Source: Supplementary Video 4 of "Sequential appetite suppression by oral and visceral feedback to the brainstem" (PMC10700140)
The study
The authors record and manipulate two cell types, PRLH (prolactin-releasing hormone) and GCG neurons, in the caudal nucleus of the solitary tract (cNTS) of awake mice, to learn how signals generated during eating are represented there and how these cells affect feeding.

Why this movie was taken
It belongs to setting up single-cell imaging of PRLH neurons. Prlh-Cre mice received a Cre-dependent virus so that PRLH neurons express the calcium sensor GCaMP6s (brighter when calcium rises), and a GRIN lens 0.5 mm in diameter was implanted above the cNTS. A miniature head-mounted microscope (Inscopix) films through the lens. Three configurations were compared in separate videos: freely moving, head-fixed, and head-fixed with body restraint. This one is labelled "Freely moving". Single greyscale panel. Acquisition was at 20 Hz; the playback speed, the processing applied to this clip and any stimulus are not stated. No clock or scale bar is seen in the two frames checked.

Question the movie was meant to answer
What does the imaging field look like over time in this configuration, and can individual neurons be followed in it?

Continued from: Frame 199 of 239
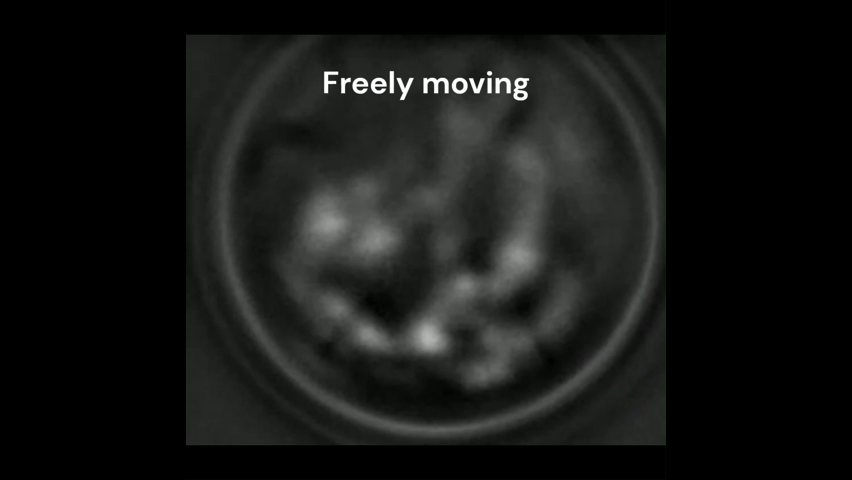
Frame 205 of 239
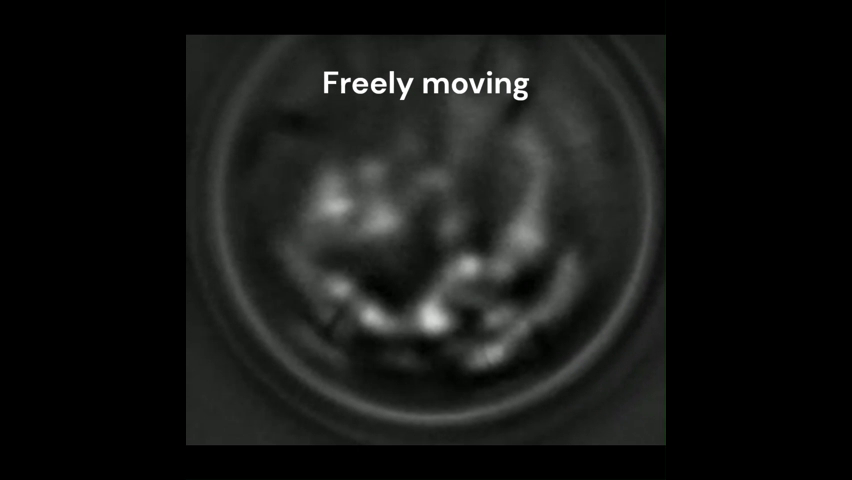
The brainstem comes into sharper register beneath the lens from one distinct image to the next, so better focus or easing motion smear explains the brighter PRLH signal more readily than firing. The tissue moves only about 10–15 µm if the ring is the 0.5 mm lens, first slightly toward the lower rim and sideways, then back from that rim while continuing sideways.

The V's base tightens with its beads, and the haze below separates into a spot and a thin oblique strand, perhaps a soma beside a neurite or aligned cells. The left-hand cluster also sharpens and its satellite returns, then softens slightly as the V's beads tighten further.

Because both groups improve together, I overstated the earlier swap: one position can show both reasonably well, although their best focus still differs slightly. The base brightens most visibly, but alongside nearly everything else, so an individual calcium transient cannot be isolated.

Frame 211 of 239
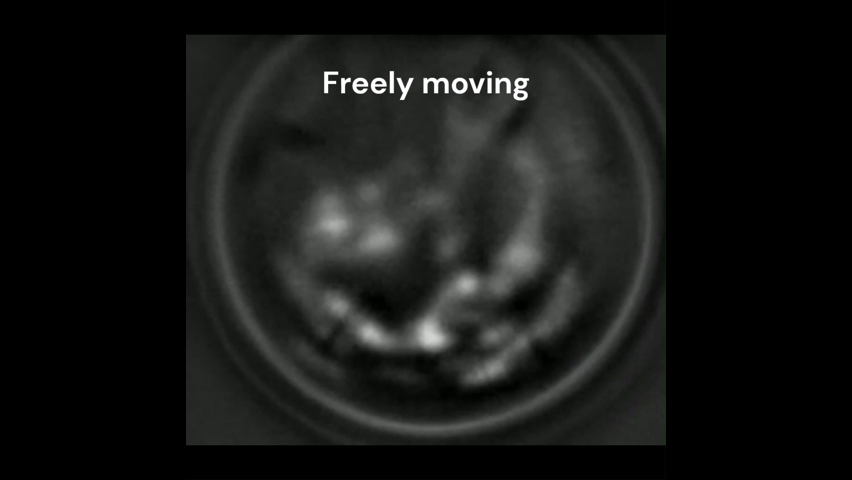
The brainstem goes briefly out of focus and recovers almost in place, so a short mechanical disturbance explains this dip in PRLH signal better than a shared fall in firing. Nearly all patches dim and soften together, with less than 10 µm of travel, mostly sideways, if the ring is the 0.5 mm lens, while the rim stays sharp. The spot and oblique strand right of the V's base fuse into haze, but the base remains compact.

By the next distinct image, the beads, spot and strand separate again in the same order, with the tissue about 10 µm or less closer to the lower rim. The base keeps its place as the brightest patch. Such rapid, shared loss and return fits a brief depth change or motion smear; a breath, swallow or body movement could cause it, but behaviour is not shown. Identities survive this disturbance, yet an uncorrected brightness trace would show a false calcium dip.

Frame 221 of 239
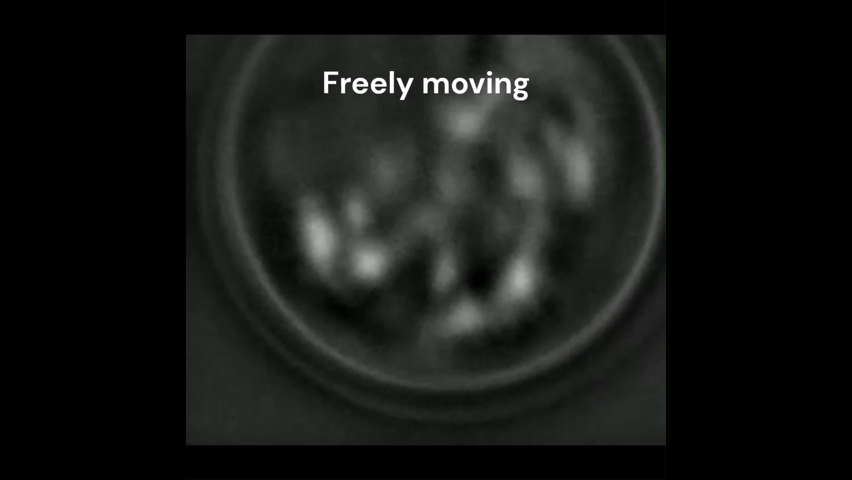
The brainstem holds still, then sweeps toward the lower rim and the left, by roughly 80 µm if the ring is the 0.5 mm lens. It is one of the largest shifts so far, and it again explains the PRLH signal better than firing. The beads first soften slightly. Then nearly all patches dim and stretch along the direction of travel, with the V's base drawn into an oblique streak, before a new view sharpens.

The left-hand cluster keeps its order of elongated patch, neighbour and satellite, so those identities survive. The V's left beads and the oblique strand disappear, while hazes near the upper and right lens resolve into compact patches, probably PRLH somata or small groups brought into focus by tilt or depth change. Added calcium there cannot be excluded.

The swelling left near the lower rim lines up better with the right-arm bead than with the base, so some dimmer swellings I earlier assigned to the base may have been its neighbour.

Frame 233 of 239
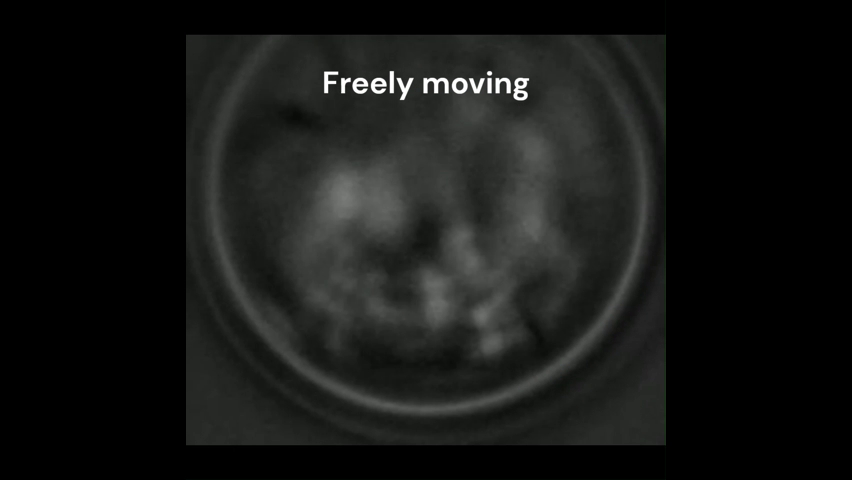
The brainstem first slides farther toward the lower rim, then lurches the opposite way, so tissue displacement again explains the PRLH signal better than a shared fall in firing. During the stepwise slide, about 35 µm if the ring is the 0.5 mm lens, the left-hand cluster keeps its order. Several central spots tighten while the swelling near the lower rim thins to an arc, as expected if tilt or depth favours different structures.

Nearly all patches then collapse abruptly into dim haze and near-vertical streaks, followed by a different, still blurred view. The rim stays sharp throughout, so the tissue has probably left the focal plane as well as moved sideways. The two-lobed haze may be the left-hand cluster, displaced by more than 100 µm, with faint beads below it perhaps belonging to the V. My claim that the cluster's identities survive holds only until this jump; activity is unreadable, and calcium changes during it cannot be excluded.

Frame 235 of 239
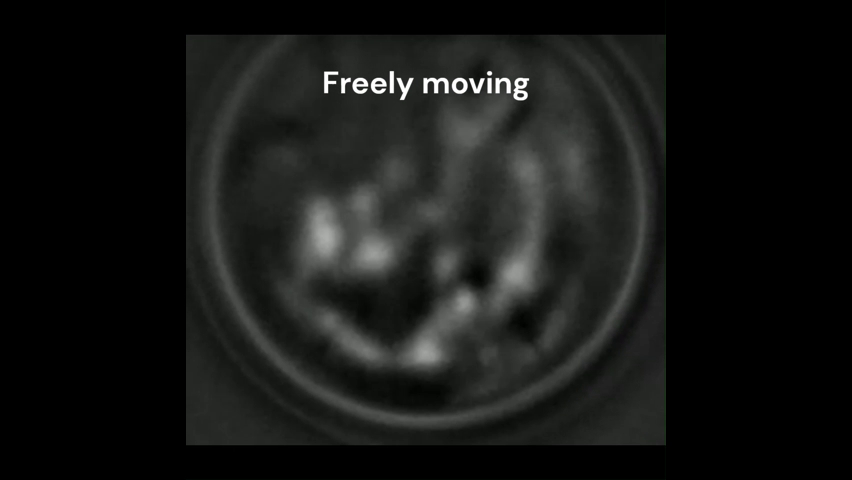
The brainstem swings back toward the lower rim and into focus, by roughly 35 µm if the ring is the 0.5 mm lens, so recovered registration explains the brighter PRLH signal better than firing. The two-lobed haze separates into the left-hand cluster's elongated patch and its compact neighbour, with the small satellite back above them. The faint beads below become the V's base and right-arm bead, joined into a nearly continuous curve.

This supports the match I called tentative, so the cluster's identities are recoverable after even that large jump. The dark gaps deepen as the patches brighten, and the round gap above the right arm reopens, but filtering could deepen gaps beside any brightening cell, so this does not exclude calcium. Two compact spots near the lower right rim nearly vanish at the same time, which fits tilt or depth change, with different structures favoured at each position.

A coincident calcium rise in some cells cannot be excluded, and activity during the excursion remains lost.

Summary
PRLH neurons of the cNTS, a brainstem station for gut vagal signals, express GCaMP6s, which brightens when firing lets calcium in. Here the brainstem's movement beneath the lens dominates that signal. The tissue shifts by frame 31, lies nearly still from about 53 to 85, and makes a large excursion around 103–127. It then swings repeatedly, with abrupt jumps around 133, 151, 157, 179, 199, 221 and 233, and recoveries around 155, 161, 187, 193 and 235. Shifts range from about 10 to over 100 µm, and the left-hand cluster covers about 150 µm along the main axis, if the ring is the 0.5 mm lens. Patches smear together, and different structures sharpen at different positions, which fits tilt or depth change. Dark gaps are weaker evidence, because filtering of the clip probably deepens them beside bright cells. In the calm, compact patches vary by only about 5% and show no clear calcium transient. Other work also found that motion precluded NTS imaging in an awake mouse [PMC9452305]. Trunk, head and neck movement, swallowing or breathing may drive it, but behaviour is not shown. The 239 frames hold only 79 distinct images, so apparent pauses of a few frames are display repeats, and frames cannot be converted securely to seconds.

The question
The movie clearly answers what the field looks like: PRLH-positive tissue stays visible but is repeatedly displaced, tilted and defocused. It answers trackability only partly. The left-hand cluster is recognisable in frames 1, 199 and 235, so some identities survive, although the tissue lies roughly 40 µm farther from the lower rim in 235 than in 1. Other structures enter, merge or vanish (125, 157, 221), and none was followed continuously through jumps such as 151 and 233. Activity could be followed only in calm stretches, such as 53–85, too short to call the cells silent. Sideways registration might recover positions, but not signal lost from focus. This clip alone cannot show whether restraint helps. In the companion clips, apparently of the same field, tissue wandered up to about 55 µm against the rim when head-fixed and under 2 µm when also body-restrained, so restraint goes with far steadier tissue there.

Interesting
1. The tissue repeatedly returns to similar arrangements (155, 161, 193, 235), mostly along one axis. The brainstem may have preferred resting positions set by neck or trunk posture. I am fairly confident of the recurrence, but not of its cause. Synchronised head-tilt and body tracking with neck EMG could test it.

2. PRLH-positive beads form a V beside dark gaps, and sometimes appear as a smooth curve (157, 199, 235). Cells or neurites may follow vessels or a fibre boundary. The beading is clear, but its identity is a guess. Two-photon stacks with labelled vessels, then histology, could resolve it.

3. Around 205–211, nearly all patches blur and recover almost in place. A breath, swallow or small body movement could push tissue through focus. The disturbance is clear, but its source is unknown. Respiration and swallowing recordings, with a calcium-independent fluorophore, could identify it and separate false calcium dips from real ones.

